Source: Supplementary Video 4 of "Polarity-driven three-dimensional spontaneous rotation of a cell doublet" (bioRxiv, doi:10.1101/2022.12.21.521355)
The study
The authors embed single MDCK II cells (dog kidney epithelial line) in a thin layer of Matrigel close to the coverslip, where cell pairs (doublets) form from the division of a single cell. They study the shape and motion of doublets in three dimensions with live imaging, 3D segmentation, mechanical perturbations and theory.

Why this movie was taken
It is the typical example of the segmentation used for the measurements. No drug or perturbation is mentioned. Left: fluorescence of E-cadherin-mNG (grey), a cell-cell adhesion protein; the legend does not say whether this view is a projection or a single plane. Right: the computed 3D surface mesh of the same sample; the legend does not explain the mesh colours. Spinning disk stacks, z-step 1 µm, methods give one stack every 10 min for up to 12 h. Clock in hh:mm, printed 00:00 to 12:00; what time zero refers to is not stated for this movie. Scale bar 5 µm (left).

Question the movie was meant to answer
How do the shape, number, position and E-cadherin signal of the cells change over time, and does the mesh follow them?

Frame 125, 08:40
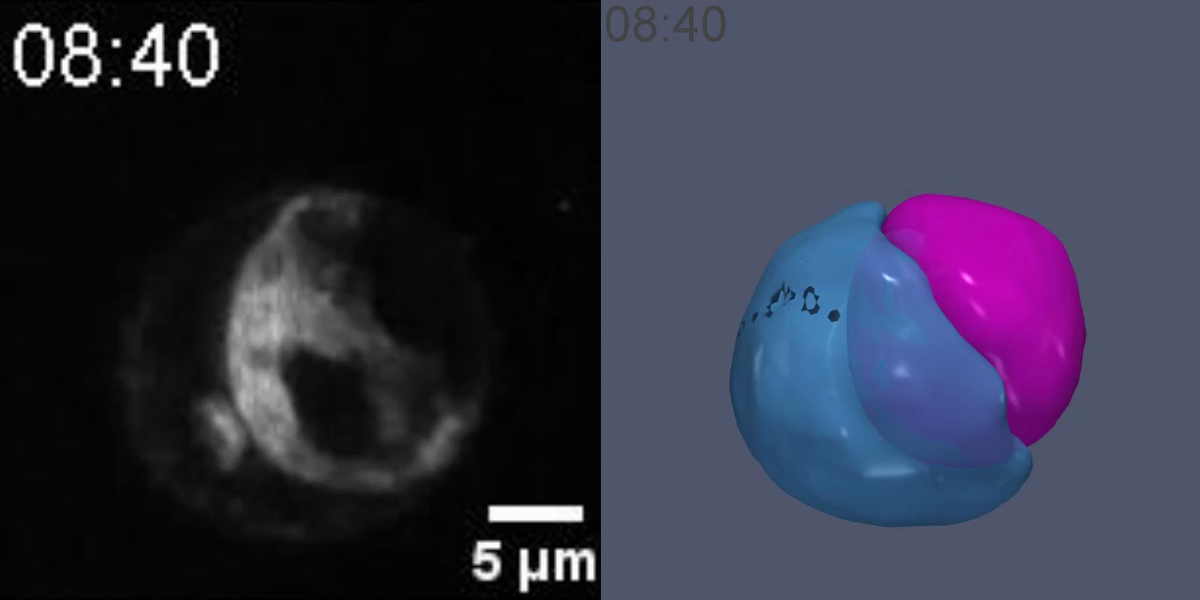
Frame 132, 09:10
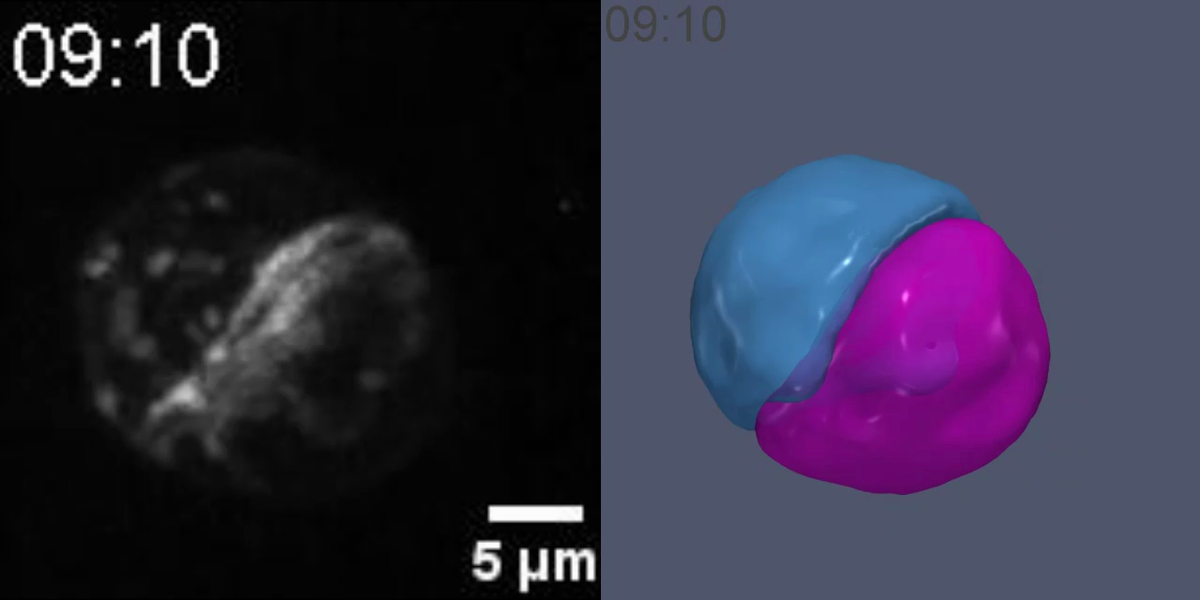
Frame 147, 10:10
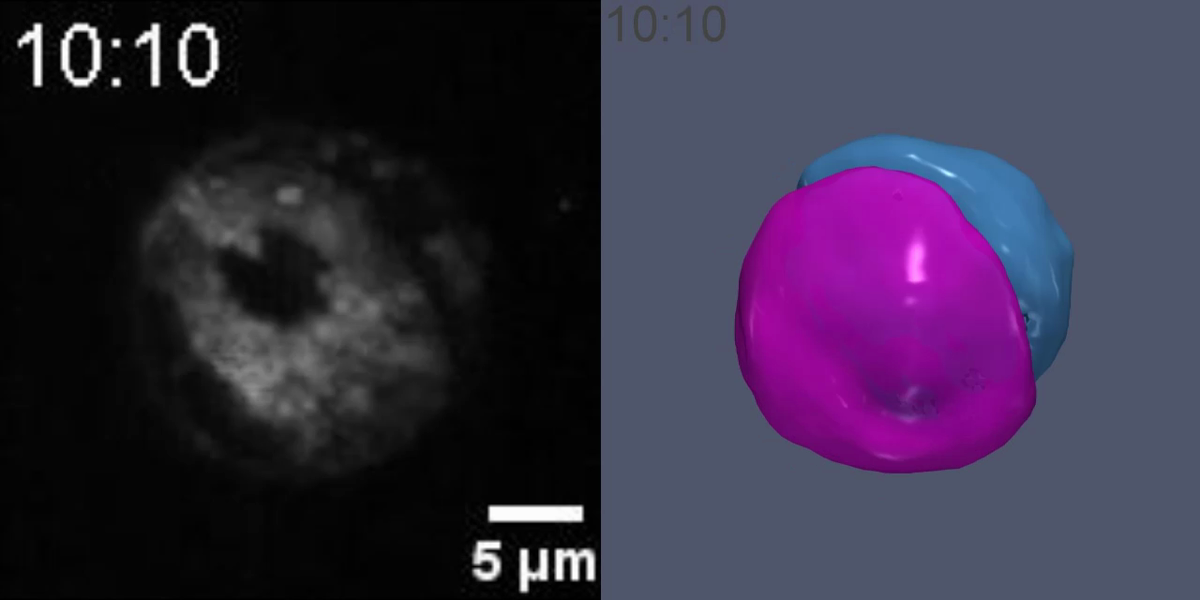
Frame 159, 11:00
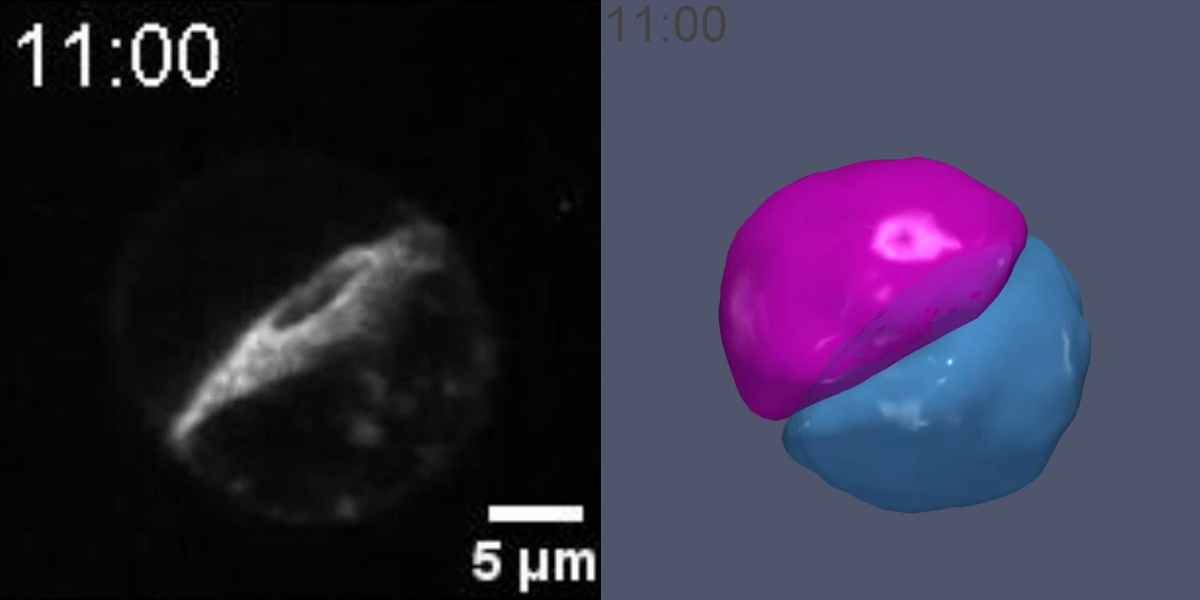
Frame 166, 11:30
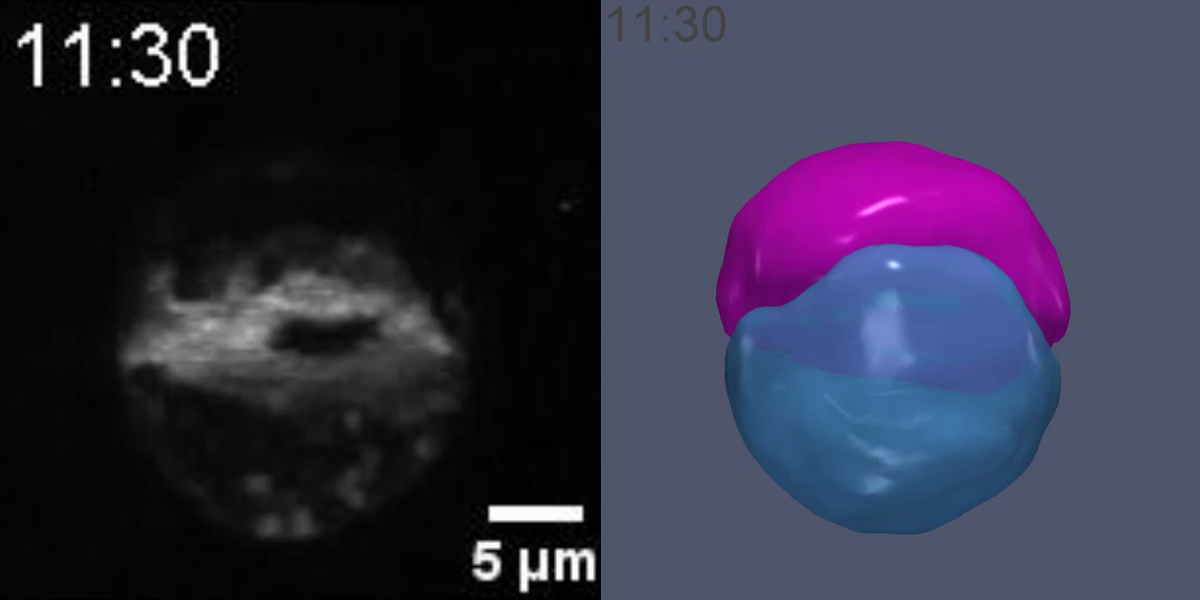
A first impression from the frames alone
The off-centre hole orbits with the pair and keeps to the same side: leading for one daughter, trailing for the other. Seen in the frames: the hole lies at the lower end of the contact at 08:40-08:50, left at 09:30-09:50, upper-left at 10:10, top at 10:30, upper right at 10:50-11:00, right at 11:30-11:40 and lower right at 12:00. Over the same period the pool-rich daughter goes left, top, right, bottom and back toward the left. Both make most of a clockwise turn in about 3 h, so the hole is fixed in the contact and serves as an internal landmark for the slow rotation (about 1.5-2 degrees per min). Whenever the geometry is readable (08:50, 09:30, 10:30, 11:30), the hole sits on the advancing side of the pool-poor daughter and the receding side of the pool-rich one. Inference: two equivalent daughters would give a contact with two-fold symmetry, and a single eccentric hole breaks it. The hole could bias the torque, be pushed off-centre by rotation, or be an unrelated mark of polarity.

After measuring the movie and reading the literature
Off-centre gap turns with a rotating cell pair
In one rotating pair of kidney cells, a gap in the adhesive contact (probably the young lumen) sat about 2 µm off centre and turned with the pair, on the same side in 36 of 40 detections, but several other pairs had nearly central gaps and what the offset does is untested.

What is untested comes first: nothing here shows why the hole is off centre or whether it affects rotation. The blebbistatin test could not be measured (one doublet, few readable views), and the relation to the rotation axis was measured in one doublet only.

What is seen: a pair of MDCK cells rotates while joined by an E-cadherin-rich contact with a dark hole. Using the mesh for orientation, I located the hole at 18 time points between 08:30 and 12:00. The pair makes just over one turn at 1.8° per minute. The hole lies on the receding side of the pool-rich cell at 18 of 18 time points, about 2 µm (a fifth of the radius) from the centre. One fixed position in contact coordinates explains 86% of its apparent movement, against at most 40% when times are shuffled. Without hand seeding the count is 17 of 17. Tilt is therefore not the explanation.

Earlier, while the pair turned nearly three times faster, 19 of 23 detections agree, but the fit is weak (R² 0.20). Detections of at least 5 µm² agree 14 of 14, and the slow-window fit predicts them (R² 0.69); the nine smaller ones show nothing. That size filter was chosen afterwards. The filtered offset is 0.27 of the radius when fast and 0.21 when slow, with overlapping intervals, so a modest push from rotation is not excluded.

The meaning is more ordinary than the first reading. In the two-colour movie the gap holds Podocalyxin, so the hole is probably the young lumen. The authors report that a lumen usually rotates with the doublet and that E-cadherin patterns persist for about 90 minutes, citing this very movie; Extended Figure 3b maps one such contact. 'Leading for one, trailing for the other' is forced by geometry, because the two cells move in opposite directions across their contact.

What remains new is the measured eccentricity and that, in the slow window, it lies within about 20° of perpendicular to the rotation axis. One doublet would do that by chance about one time in five (inference). Other doublets argue against a rule: in SV1 one keeps its patch at one end in 16 of 16 sections, one switches ends, and one is central yet rotates. Of three independent SV2 doublets one stays near the centre; the panel that looks most alike is the same doublet.

Best reading: a lumen placed off centre and mostly carried along by a solid-like contact. Plotting lumen offset against ω in the authors' 14 segmented doublets would settle whether there is more.

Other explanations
(a) Tilt/projection or poor centre: the fit includes tilt, gives R² 0.86, and the hole is also nearer one end of the bright contact in frontal views; under 5%.
(b) Rotation pushes the lumen off centre: for, 0.27 R fast against 0.21 R slow (overlapping intervals); against, speed falls 2.7-fold with little change, and doublet C rotates with a central patch; about 12%.
(c) An eccentric lumen biases torque or sets the axis: for, near-zero axis component in this doublet; against, doublets with central patches also rotate, and an alignment within about ±20° arises by chance roughly 1 in 5; about 8%.
(d) A link with the pool-rich daughter: n = 1, cells not distinguishable elsewhere; cannot be tested.

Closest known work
Nearest, opened: the source preprint 10.1101/2022.12.21.521355: lumen and E-cadherin pattern co-rotate. Left as new: the measured eccentricity and its direction relative to ω, in one doublet. Its journal version (Nat. Phys. 2024, 20:1194, cited in PMC12238380) was not read. PMC4822036 (opened, keyword passages): Podocalyxin delivered around the first cytokinetic bridge, placed at the centre of the two-cell cyst; no rotation in those passages. PMC12238380 (opened, keyword passages): lumen number and fusion; only cites the doublet work. Abstracts only: PMC5117205 (displaced midbody, ectopic lumens), PMC11609601, PMC4976216 (apical site at the two-cell stage).

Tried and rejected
Fluorescence outlines as the centre were dropped for the mesh silhouette. The first seeded hole pass leaked at 11:00 and was rerun. First SV1 script failed, rerun. SV1 convex hulls miss dim outlines (R frames 18-20, 31), so single values are rough; LR axis unwrapping is doubtful. Small-hole detections in the fast window do not support the claim. My earlier statement that offset shows no sign of scaling with speed is withdrawn: the filtered values are 0.27 and 0.21 R.

